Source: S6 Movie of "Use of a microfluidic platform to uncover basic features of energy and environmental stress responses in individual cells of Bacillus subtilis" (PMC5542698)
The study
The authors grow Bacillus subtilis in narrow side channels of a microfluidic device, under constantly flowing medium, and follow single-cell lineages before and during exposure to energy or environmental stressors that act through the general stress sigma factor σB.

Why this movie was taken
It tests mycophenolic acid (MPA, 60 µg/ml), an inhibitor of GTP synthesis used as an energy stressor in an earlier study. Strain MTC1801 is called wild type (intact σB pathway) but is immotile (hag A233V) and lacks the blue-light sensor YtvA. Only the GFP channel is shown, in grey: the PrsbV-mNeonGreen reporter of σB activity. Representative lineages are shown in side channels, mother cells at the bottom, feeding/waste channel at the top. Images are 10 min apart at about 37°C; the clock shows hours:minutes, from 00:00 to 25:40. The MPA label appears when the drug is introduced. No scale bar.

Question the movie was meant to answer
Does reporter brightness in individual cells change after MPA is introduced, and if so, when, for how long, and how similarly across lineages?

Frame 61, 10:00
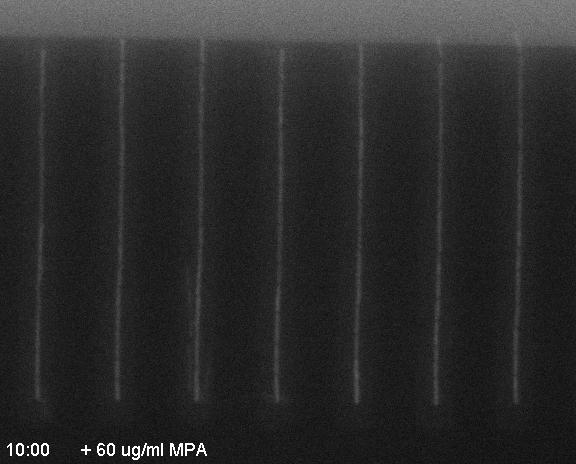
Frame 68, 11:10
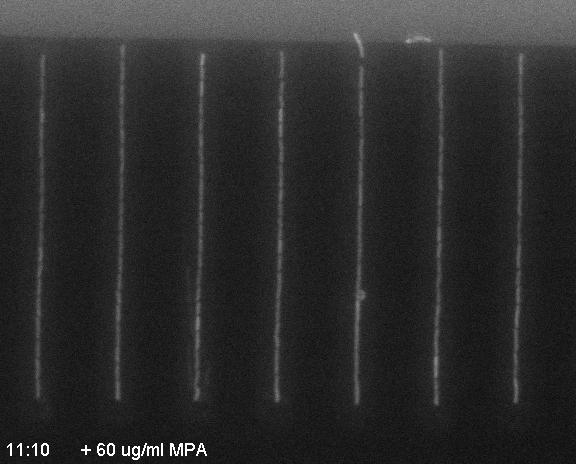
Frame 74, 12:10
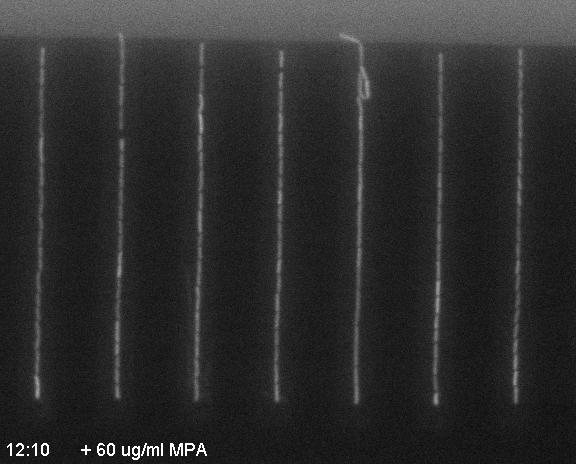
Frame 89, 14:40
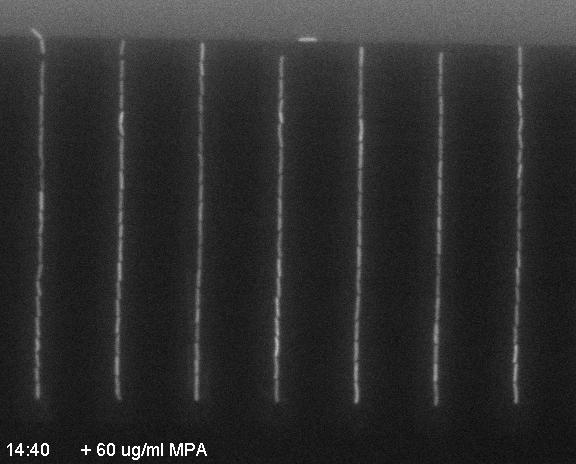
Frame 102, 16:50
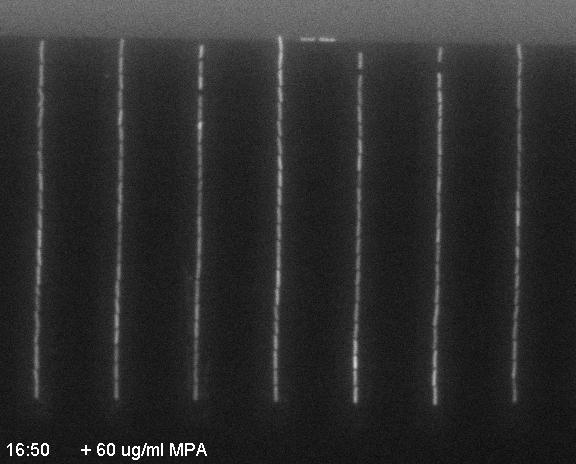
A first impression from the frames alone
MPA gives a shared, unbroken sigma-B plateau for more than sixteen hours, not separate pulses. Seen: all lineages rise together from 30-40 min after the drug label and remain at about 3.5-4.3 times baseline to the end, while the cells grow and divide. Known: energy stress, including MPA, has been described as causing repeated random pulses in individual cells. Inference: at this dose or in this strain and flow regime, the RsbP route may hold RsbV partly dephosphorylated in a graded way. Alternatively, pulses may be so frequent that a stable reporter averages them into a plateau. The two readings imply different circuit behaviour.

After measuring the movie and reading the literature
Sustained stress response under mycophenolic acid, already reported
When the cells are given mycophenolic acid, which blocks GTP synthesis, all seven lineages shown slowly switch on their stress reporter and keep it raised to the end of the film, as the source paper already plots and discusses.

Tests that would show the cause cannot be run here: no rsbP, rsbU or sigB mutant was filmed with mycophenolic acid, no fast-degrading reporter was used, and the DMSO control belongs to the CCCP set. What follows is therefore about the pattern, in seven displayed lineages from one experiment.

The drug stops cells making GTP. Earlier pad work described separate random sigma-B pulses (as summarised by the source). Here 7 of 7 lineages instead rise and stay up. The label appears at frame 55 and brightness leaves baseline 30-60 min later; new medium takes about 50 min to arrive, so part of that delay may be plumbing. Half the rise takes about 120 min. From frame 81, lane means sit at 3.7-4.2 times baseline and never go below 3.0. In cell-sized windows, 8,916 of 8,925 are at least twice baseline; seven of the nine exceptions are gaps in one column, two were not inspected. Cells keep doubling about every 43-58 min.

The plateau is not flat within a cell line. Mother cells wander between about 2.2 and 6.4 times baseline, independently, once three intervals with lost, dimmed or displaced end cells are left out by eye. Promoter activity, corrected at the fitted growth rate, falls to 1.83-2.95 and climbs to 5.3-7.6 times baseline, and is never below 1.5 in any of the seven. Some excursions equal, in absolute size, the spontaneous pulse seen before the drug.

Could pulses add up to this? Simulated pulses every 100-300 min vary too much and fall too low. Events about every 25 min or faster would fit most lanes, and up to 25-50 min the noisiest. Sparse on/off pulsing is unlikely; steady output and rapid small pulses are not separated. The model is simple and the limit is rough.

The controls behave: DMSO stays flat, CCCP gives one brief peak, the rsbP deletion hardly responds to CCCP, and 2% ethanol gives a spike and weaker tail.

The source paper already says this. S1 Fig plots 23 lineages, and the text calls the response sustained with little evidence of pulsing and gives the same caveat. It reports 190 min to half-maximum against my 120, unresolved. A later model (PMC10431680) calls a raised steady level not yet observed; this could be one, but lacks the predicted first peak. The finding is real, known, and of low further interest.

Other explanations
1. Frequent small pulses averaged into a plateau (about 20%). FOR: clonal bright streaks; excursions of 0.5-4.4 baseline units, the largest inflated by lost end cells, some as large in absolute terms as the pre-drug pulse (2.9). AGAINST: they ride on a raised floor, and events about every 25 min or faster are needed in the simulation for most lanes; the noisiest lane (5) allows up to about 25-50 min. The earlier report had pulses every few hundred minutes (as summarised). Not excluded; the source says so too.
2. Slower growth or dilution alone (about 3%). AGAINST: a fourfold rise needs about fourfold slower growth; plateau doubling is about 43-58 min against roughly 32-48 min in the CCCP and DMSO experiments. The pre-drug rate in this movie could not be measured, so a partial contribution stands.
3. Optical, display or drug-fluorescence artefact (under 2%). AGAINST: steady background, no saturation; rise confined to cells.
4. Rise of the rsbV promoter reporter without sigma-B. Not excluded here: no sigB mutant with MPA. S10 Fig shows occasional spontaneous peaks even without both phosphatases, so single peaks need not report the stress pathway.

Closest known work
PMC5542698 (opened; the source): the same result, the same contrast with pulsing, the same averaging caveat. What is left as new is only a rough, model-based limit on pulse spacing. PMC10431680 (opened in passages): a sigma-B circuit model in which stronger RsbV dephosphorylation gives single pulse, stochastic pulsing, oscillation, then a single pulse followed by a raised level; it says the last two 'have not yet been observed experimentally'. Same: a raised level. Different: no clear initial overshoot here, and no dose series. PMC4100694 (the earlier MPA pulsing report): tried, not in the open collection, known only through checks. Bulk-culture MPA study (ref. 32 of the source): not found, known only through a check. PMC7031267 (biofilm pulsing): opening only, not opened.

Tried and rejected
First mother-cell trace hit the clock text in lanes 1-3; redone. Promoter activity first used a dilution rate twice the fitted one; rerun at 0.12-0.28, minima fall to 1.70-2.77 at the lowest rate but none below 1.5. 'Events every 6-25 min' was too narrow; with other doubling times and random pulse sizes it is about 25 min or faster for most lanes, up to 25-50 min for lane 5. Automatic label detection failed for DMSO and ethanol; checked by eye and remeasured. Apparent collapses in lanes 1, 2 and 5 are lost, dimmed or displaced end cells. Whether excursions exceed ordinary expression noise: not testable, no constitutive channel in the movie.

